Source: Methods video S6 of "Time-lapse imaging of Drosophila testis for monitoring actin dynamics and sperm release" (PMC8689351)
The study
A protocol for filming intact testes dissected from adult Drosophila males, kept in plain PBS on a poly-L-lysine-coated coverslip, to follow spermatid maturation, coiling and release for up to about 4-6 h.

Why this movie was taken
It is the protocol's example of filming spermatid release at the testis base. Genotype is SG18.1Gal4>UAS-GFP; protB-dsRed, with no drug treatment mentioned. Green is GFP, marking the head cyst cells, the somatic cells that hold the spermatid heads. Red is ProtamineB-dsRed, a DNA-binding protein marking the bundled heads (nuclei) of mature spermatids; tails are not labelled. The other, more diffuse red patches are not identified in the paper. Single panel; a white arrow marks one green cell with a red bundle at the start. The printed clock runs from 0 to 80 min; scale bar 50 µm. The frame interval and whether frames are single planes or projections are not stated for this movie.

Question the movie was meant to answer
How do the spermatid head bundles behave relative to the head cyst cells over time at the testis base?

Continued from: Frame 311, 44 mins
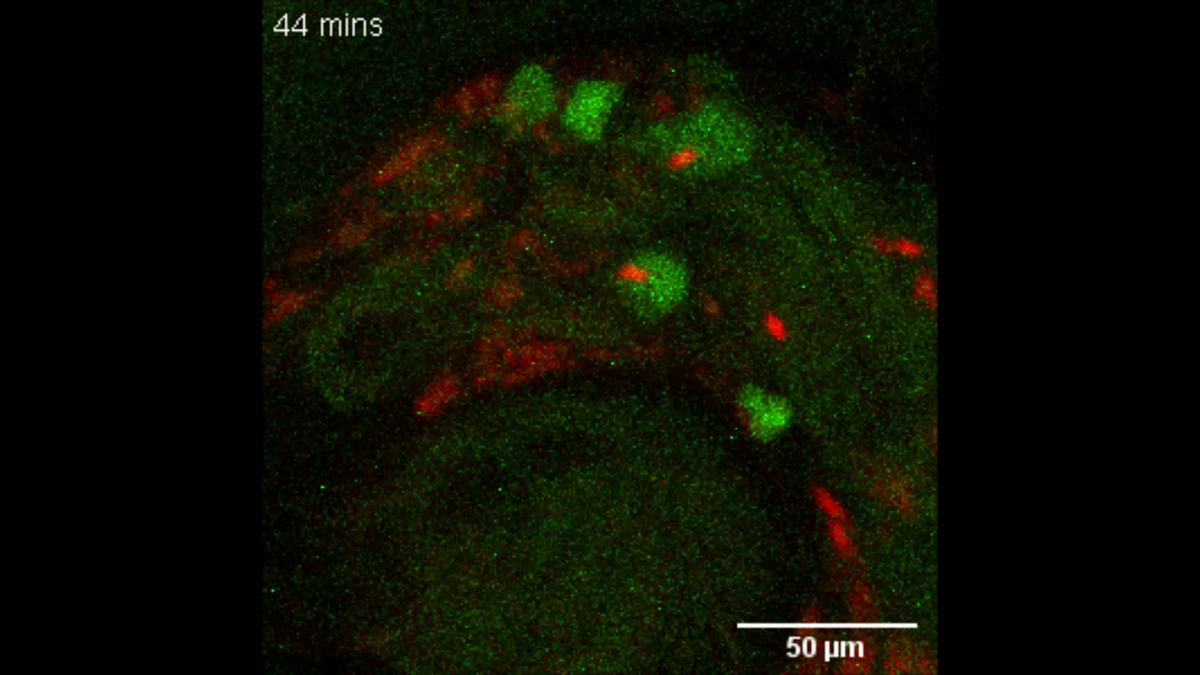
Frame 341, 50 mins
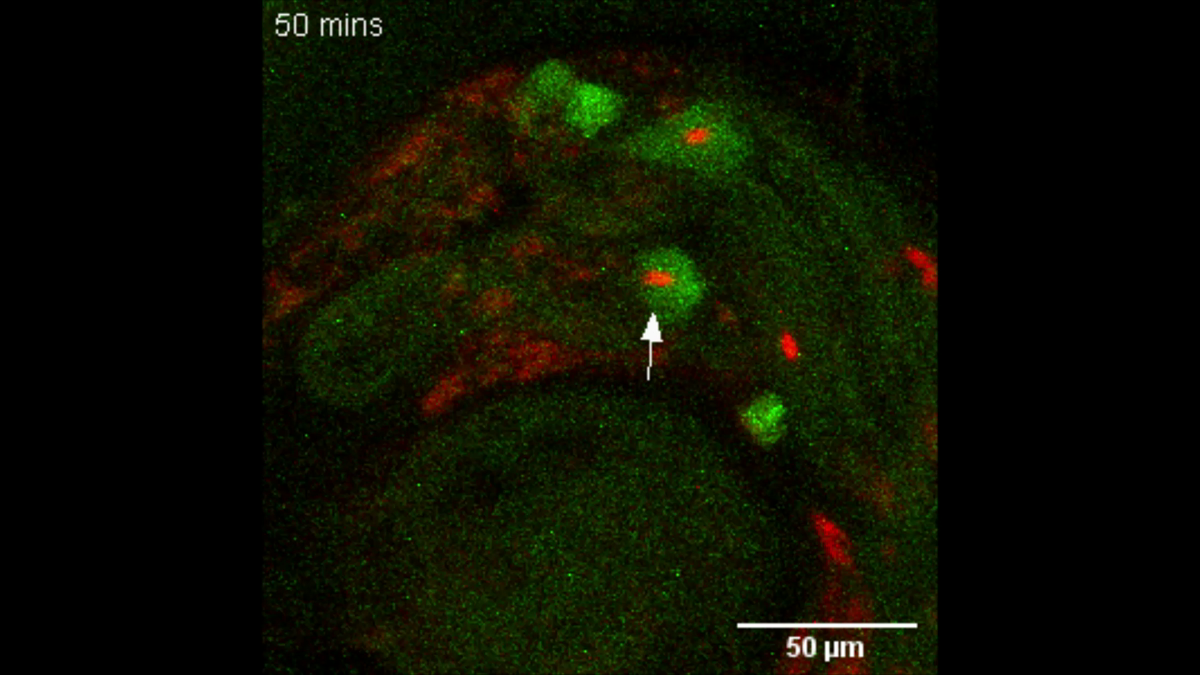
The two loaded head cyst cells draw their sperm heads back in rather than releasing them. In the deeper cell, newly arrowed from 48 minutes, the ProtamineB-dsRed bundle turns slightly and moves about 7 µm while the cell body moves about 5 µm the same way. The projecting end therefore ends up almost wholly within the GFP outline, so its long stay at the rim was not committed exit. The superficial bundle also leaves its cell's edge, reaching the middle by 50 minutes. It stays rod-like until 48 minutes, then shortens, probably tilting. Both bundles remain compact, so the clamps probably hold while tail or tissue forces shift the heads; overlap in depth could mimic some of this enclosure.

The emptied cell touches its bright neighbour again by 48 minutes and gains no bundle, which further supports release. The flank's empty cell loses its notch and rounds up by 48 minutes, so that deformation was reversible. The far-flank pair closes into a single, more compact outline again, as expected if two cysts overlap in this view.

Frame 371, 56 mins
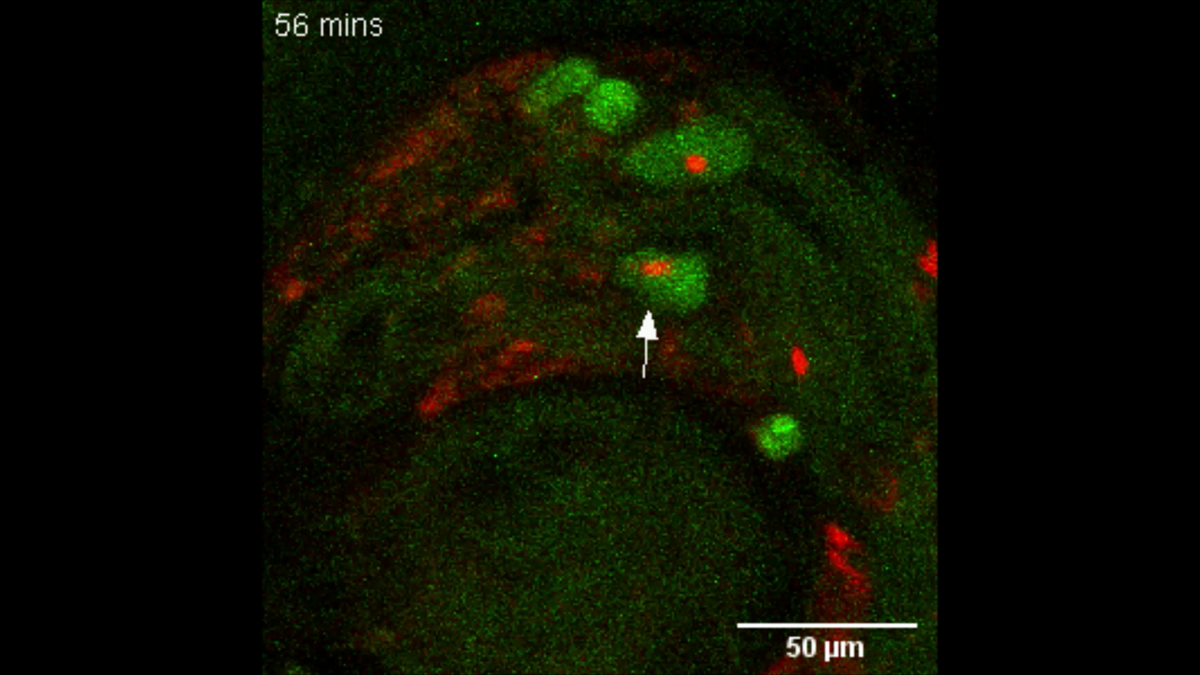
The deeper head cyst cell appears to be keeping its hold on the heads as they sit at its rim. Its ProtamineB-dsRed bundle projects again by 52 minutes, but by 54 minutes a lobe of GFP-filled cytoplasm surrounds the projecting end and persists at 56 minutes. The bundle stays compact and rod-like, so the cell has probably extended around it, or been stretched by it. In earlier work, head cyst cells assembled actin around head tips that threatened to penetrate them, but neither actin nor the polarity of the bundle is marked here, so the covered end could equally be the tail side. A focus change could also reveal this lobe.

In the superficial cell, the bundle turns about 40° by 52 minutes, then shortens to a near-round spot and moves about 4 µm toward the cell's inner side by 56 minutes. The heads are probably pivoting toward end-on, still enclosed.

The emptied cell elongates and brightens again without regaining a bundle, so its earlier dimming was more likely focus drift than GFP loss. The far-flank outline separates again into two compact bundles by 56 minutes, which supports two neighbouring cysts.

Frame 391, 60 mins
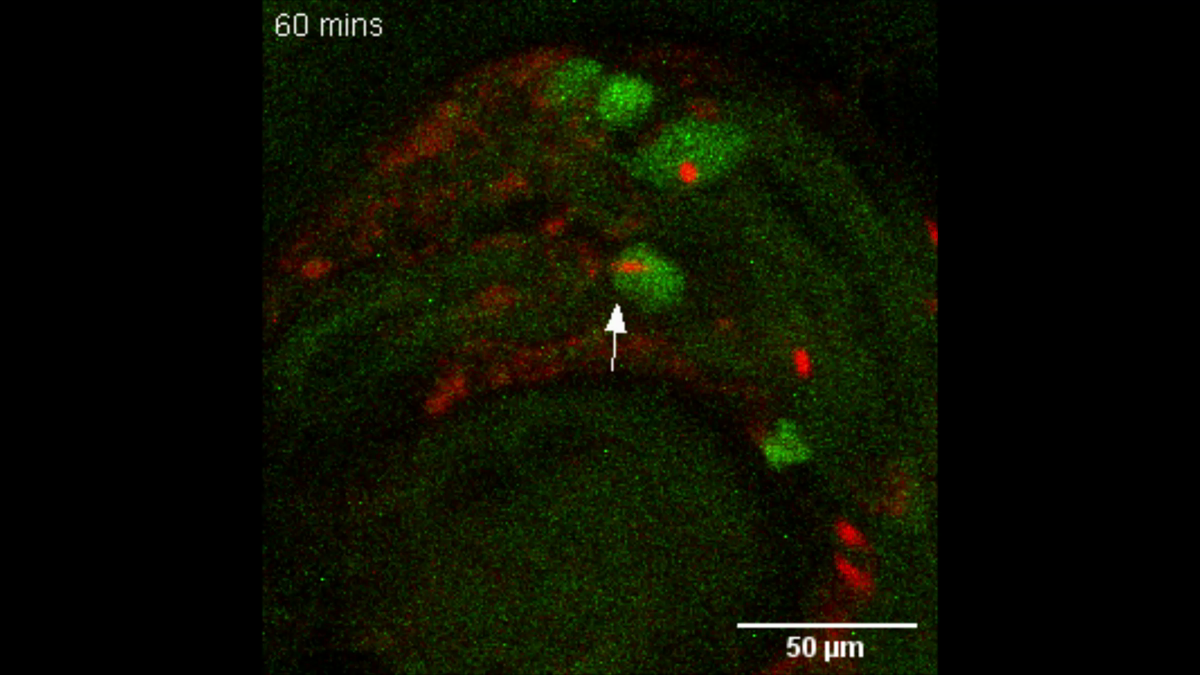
The deeper head cyst cell still holds its sperm, but its extra covering around the heads proves brief. The ProtamineB-dsRed bundle and the cell travel together, about 3 µm by 58 minutes and nearly 5 µm more by 60 minutes. Meanwhile the cell rounds, so by 60 minutes the lobe has merged into a compact oval and the bundle's outer tip again reaches the rim. The heads stay rod-like, which suggests the clamp holds while the cytoplasm is stretched and recovers, but their signal is thinner by about a quarter at 60 minutes. That could be a few heads shifting in the clamp or a focus change, which could also exaggerate the loss of the lobe.

The superficial bundle remains a near-round spot and shifts about 3 µm to its cell's inner edge, consistent with heads still clamped and seen roughly end-on. The emptied cell overlaps its bright neighbour, then dims and separates slightly, with no bundle returning.

The far-flank pair stays clearly resolved as two compact, roughly parallel bundles. The flank's empty cell becomes angular again while the nearby bundle barely moves.

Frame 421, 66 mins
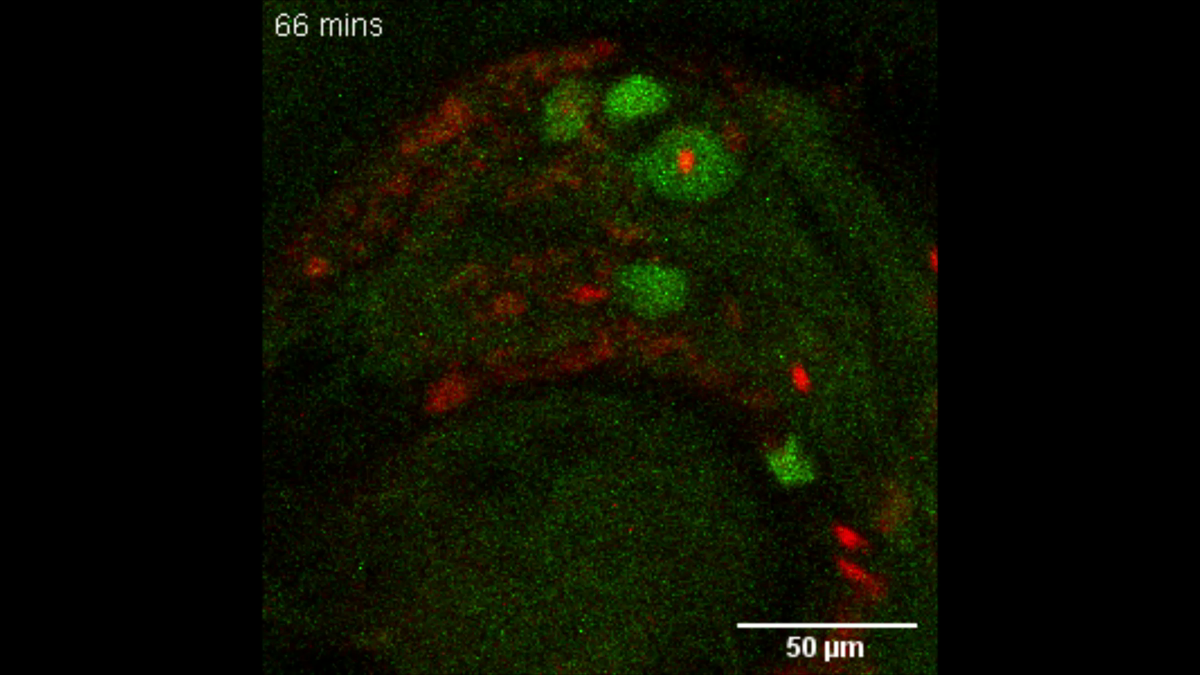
The deeper head cyst cell now releases its sperm heads, the clearest exit so far. At 62 minutes the ProtamineB-dsRed bundle has slid outward but its inner end is still seated in GFP. By 64 minutes it lies wholly outside as a thin, curved streak, dimmer than before, having moved about 13 µm relative to the cell in one step. It is still outside at 66 minutes, shorter and slightly nearer the cell. Its visibility after exit makes focus drift an unlikely explanation and strengthens the earlier release reading at the first arrowed cell.

The narrow shape suggests the clamp gave way and the heads were drawn out lengthwise, as at the first arrowed cell, and both bundles left on the same side of their cells. A shared direction fits pull by the tails toward a common outlet, as seen in earlier work (PMC6398457), though the duct is not identified here. The cell is slightly stretched along the exit line at 64 minutes and rounder at 66 minutes, with no sign of rupture; this and the partial recoil of the heads would fit slackening tension or tissue movement.

The superficial cell still encloses its short bundle, which moves from the inner edge to the middle, so release remains unsynchronized between cysts.

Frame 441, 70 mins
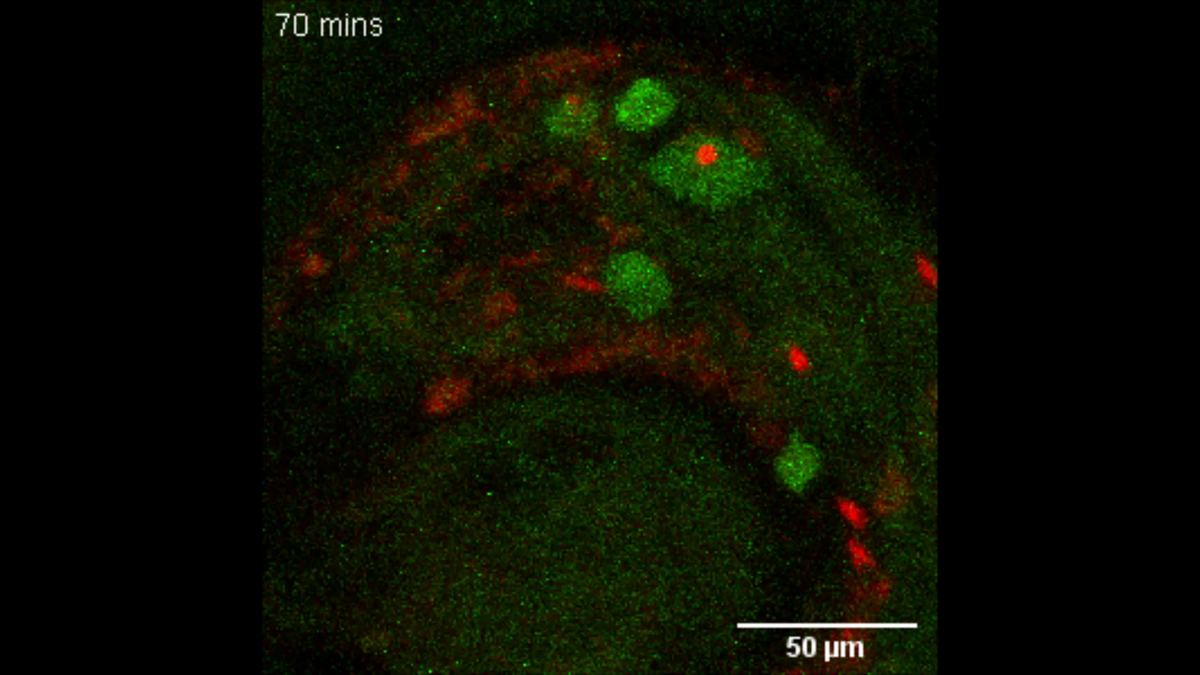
The released heads stay beside the deeper head cyst cell instead of travelling on, so leaving its cytoplasm and departing for the duct look like separate steps. The gap narrows by 68 minutes, when the ProtamineB-dsRed streak also dims, and by 70 minutes the streak is bright again and its inner end meets the GFP rim. The reversible dimming shows that focus alone can weaken this signal. The cell moves 4-5 µm toward the heads, which shift less, so this is mainly the cell approaching rather than sperm re-entering. The renewed contact makes complete detachment uncertain: a thin tether could remain, or tissue movement may have pushed them together. The cell stays rounded and GFP-filled, again without sign of rupture.

The superficial cell still holds its sperm but stretches into a tapered, lens-like shape. Its bundle becomes a round spot and slides about 4 µm toward the outer edge, probably turning fully end-on while still clamped. Earlier edge positions reversed, so this alone does not signal release.

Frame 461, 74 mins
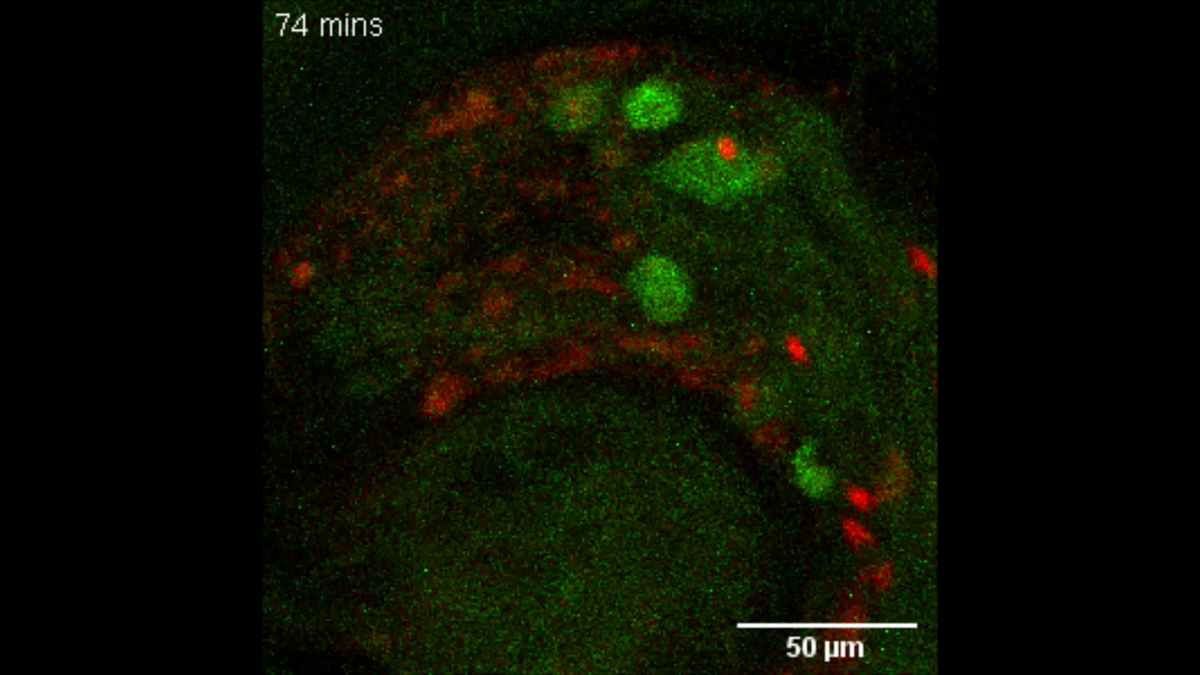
The heads released from the deeper head cyst cell are losing their compact bundle signal while the cell moves away. The ProtamineB-dsRed bundle is still a distinct streak beside the cell at 70 minutes. It dims by 72 minutes, and by 74 minutes only a faint, longer streak remains, its inner end near the GFP rim. The cell shifts about 6-7 µm away, at an even pace over the four minutes, and stays intact. The heads may be spreading along their exit path or stretched by a remaining tether, but the streak had already dimmed and recovered once between 66 and 70 minutes, so loss of focus and overlap with the diffuse dsRed patches could look similar, and departure toward the duct is unproven.

The superficial cell still holds its bundle, which slides to the outer rim and becomes slightly less round, probably tilting back from end-on; earlier rim positions reversed.

The flank's empty cell becomes notched and crescent-shaped as it shifts, and the two nearby bundles draw a few micrometres closer together. Both remain compact, so uneven tissue contraction is more likely here than release.

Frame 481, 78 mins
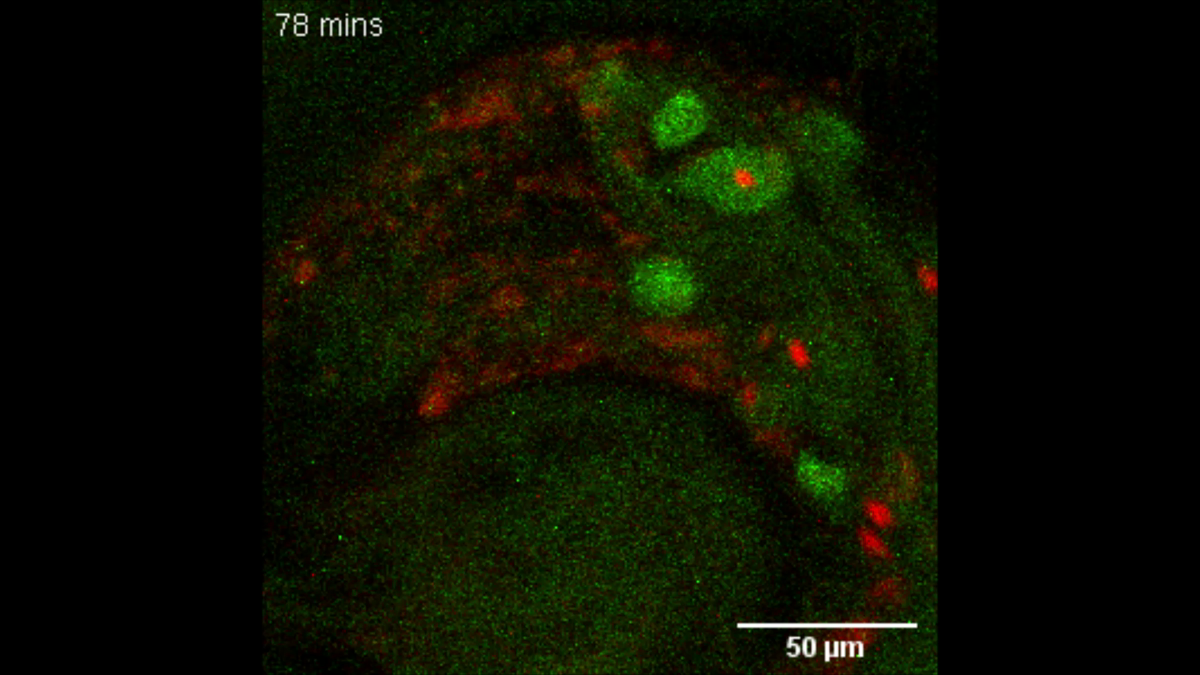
The superficial head cyst cell keeps its sperm and brings the heads back from its rim. Its ProtamineB-dsRed bundle lengthens in view by 76 minutes, then by 78 minutes shortens, turns about 30-40° and sits near the cell's centre. Relative to the cell, it moves inward about 5 µm, mostly after 76 minutes. The compact signal suggests the heads are still clamped while tail forces or cell reshaping move them, although overlap in depth could exaggerate enclosure. Once again, reaching the rim did not commit this cyst to release.

In the deeper cell, the GFP-filled cytoplasm changes from an upright to a broader oval and regains no bundle, while the faint streak beside it is no longer distinct. This supports lasting release, but not arrival in the duct: dispersal or focus loss could both hide the heads.

The flank's empty cell fills out its notch, so that deformation was again reversible. The two nearby bundles shift about 5-6 µm together, still compact, as expected from tissue movement.

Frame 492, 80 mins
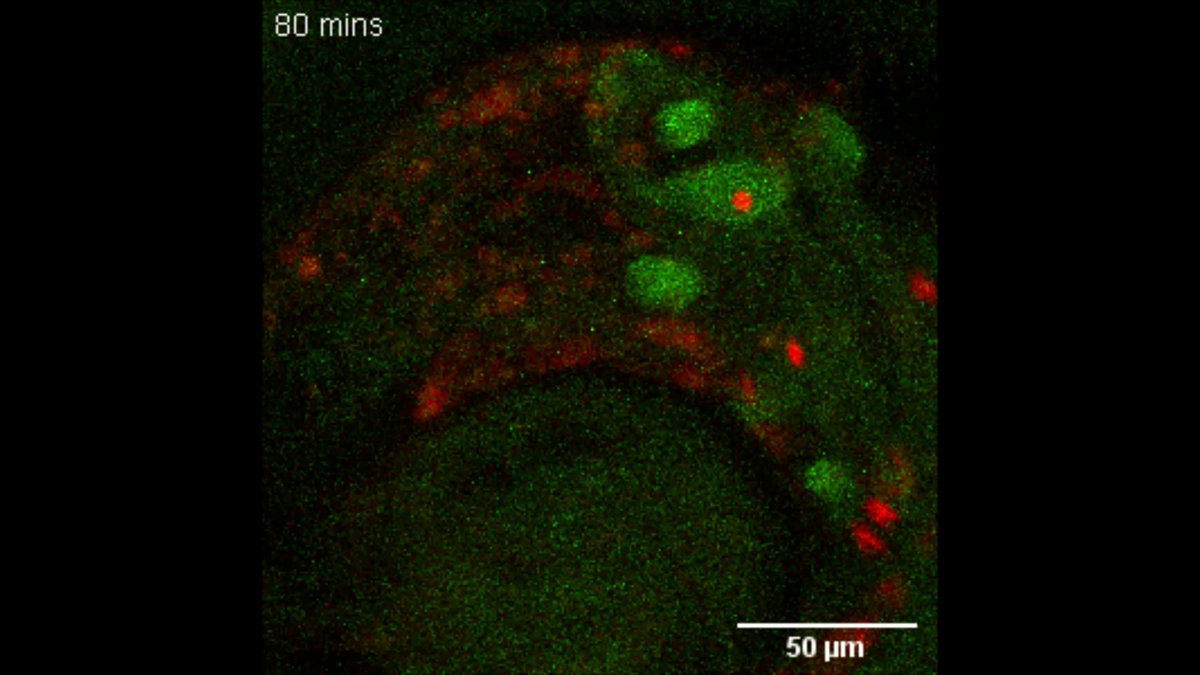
The superficial head cyst cell ends the movie with its sperm heads still enclosed. In these last two minutes its ProtamineB-dsRed bundle moves about 6 µm toward the testis interior while the cell shifts roughly half as far the same way, so the heads slide about 3 µm toward its inner edge. The bundle rounds to a compact spot, probably turning end-on while still clamped, and the GFP-filled cytoplasm tapers further. Tail coiling or tissue forces could drive both.

The deeper cell broadens slightly and regains no bundle, which still fits lasting release. The flank's empty cell rounds and dims, probably by changing shape or focus, while the nearby bundles barely move.

Over 80 minutes, two of the three initially loaded cells appear to have released their heads, 30 minutes apart, each after reversible sliding and tilting and each leaving an intact GFP-filled cell. Release therefore looks abrupt and cyst by cyst, but entry into the duct was not seen.

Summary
In the fly testis, a head cyst cell grips the heads of 64 sister spermatids in a tight bundle until the sperm leave for the seminal duct. At 0 min, three GFP-filled head cyst cells held compact ProtamineB-dsRed bundles. Until about 32 min, all three bundles turned, tilted and slid inside their cells as intact units, while the whole testis also shifted unevenly. The superficial and deeper bundles turned in the same sense, a net 110° and 90° by 30 min, which fits the cyst rotation known to precede release (PMC6398457). The first arrowed cell's bundle was at its tip at 32 min, outside as a tapered streak at 34 min and gone by 36 min. The deeper cell's bundle repeatedly reached the rim and was drawn back or covered by a brief GFP lobe (54-58 min). It left between 62 and 64 min, stayed beside the cell, then faded by about 74 min. Both emptied cells kept their GFP after release and rounded up at first. The superficial cell still enclosed its bundle at 80 min.

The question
The movie answers the question partly. Head bundles stay compact and mobile within their head cyst cells, then leave abruptly, within one 2 min step and one cyst at a time, and the cell remains behind. The clearest evidence is the deeper cell: loaded at 0, 18 and 44 min, with its bundle outside at 64-66 min and still absent at 80 min. The first arrowed cell (32-36 min, empty at 44 min) supports this, but its bundle soon vanished. Both bundles left lengthwise on the same side of their cells, as expected if tails pull toward a common duct; earlier work saw tail-first retraction (PMC6398457). The superficial cell, loaded throughout, shows that release is not synchronized. Movement into the duct was not seen, and unknown focal depth leaves final destinations unproven. With two exits and no tail label, neither the driving force nor typical timing can be established.

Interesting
1. Reaching the cell's rim did not predict release: the deeper bundle projected from about 26 to 44 min, returned by 50 min and left only by 64 min. The clamp may resist pull until it fails. I am fairly confident of the pattern, less of the cause. Volumetric imaging with labelled tails and F-actin, plus laser cutting of tails, would test it.

2. A GFP lobe briefly covered the projecting heads at 54-58 min, before the final exit. It could be protective cytoplasmic extension or passive stretching. Confidence is low, because focus could mimic it and the bundle's polarity is unmarked. An actin reporter, with and without acute actin inhibition, would separate these.

3. Released heads lingered beside the deeper cell for about 8-10 min, and contact resumed at 70 min. Exit and departure may be separate steps, perhaps with a remaining tether. Confidence is moderate for the delay, low for a tether, because the streak's signal also dimmed and recovered at 68-70 min. Membrane and tail labels, followed in 3D into the duct, would test it.

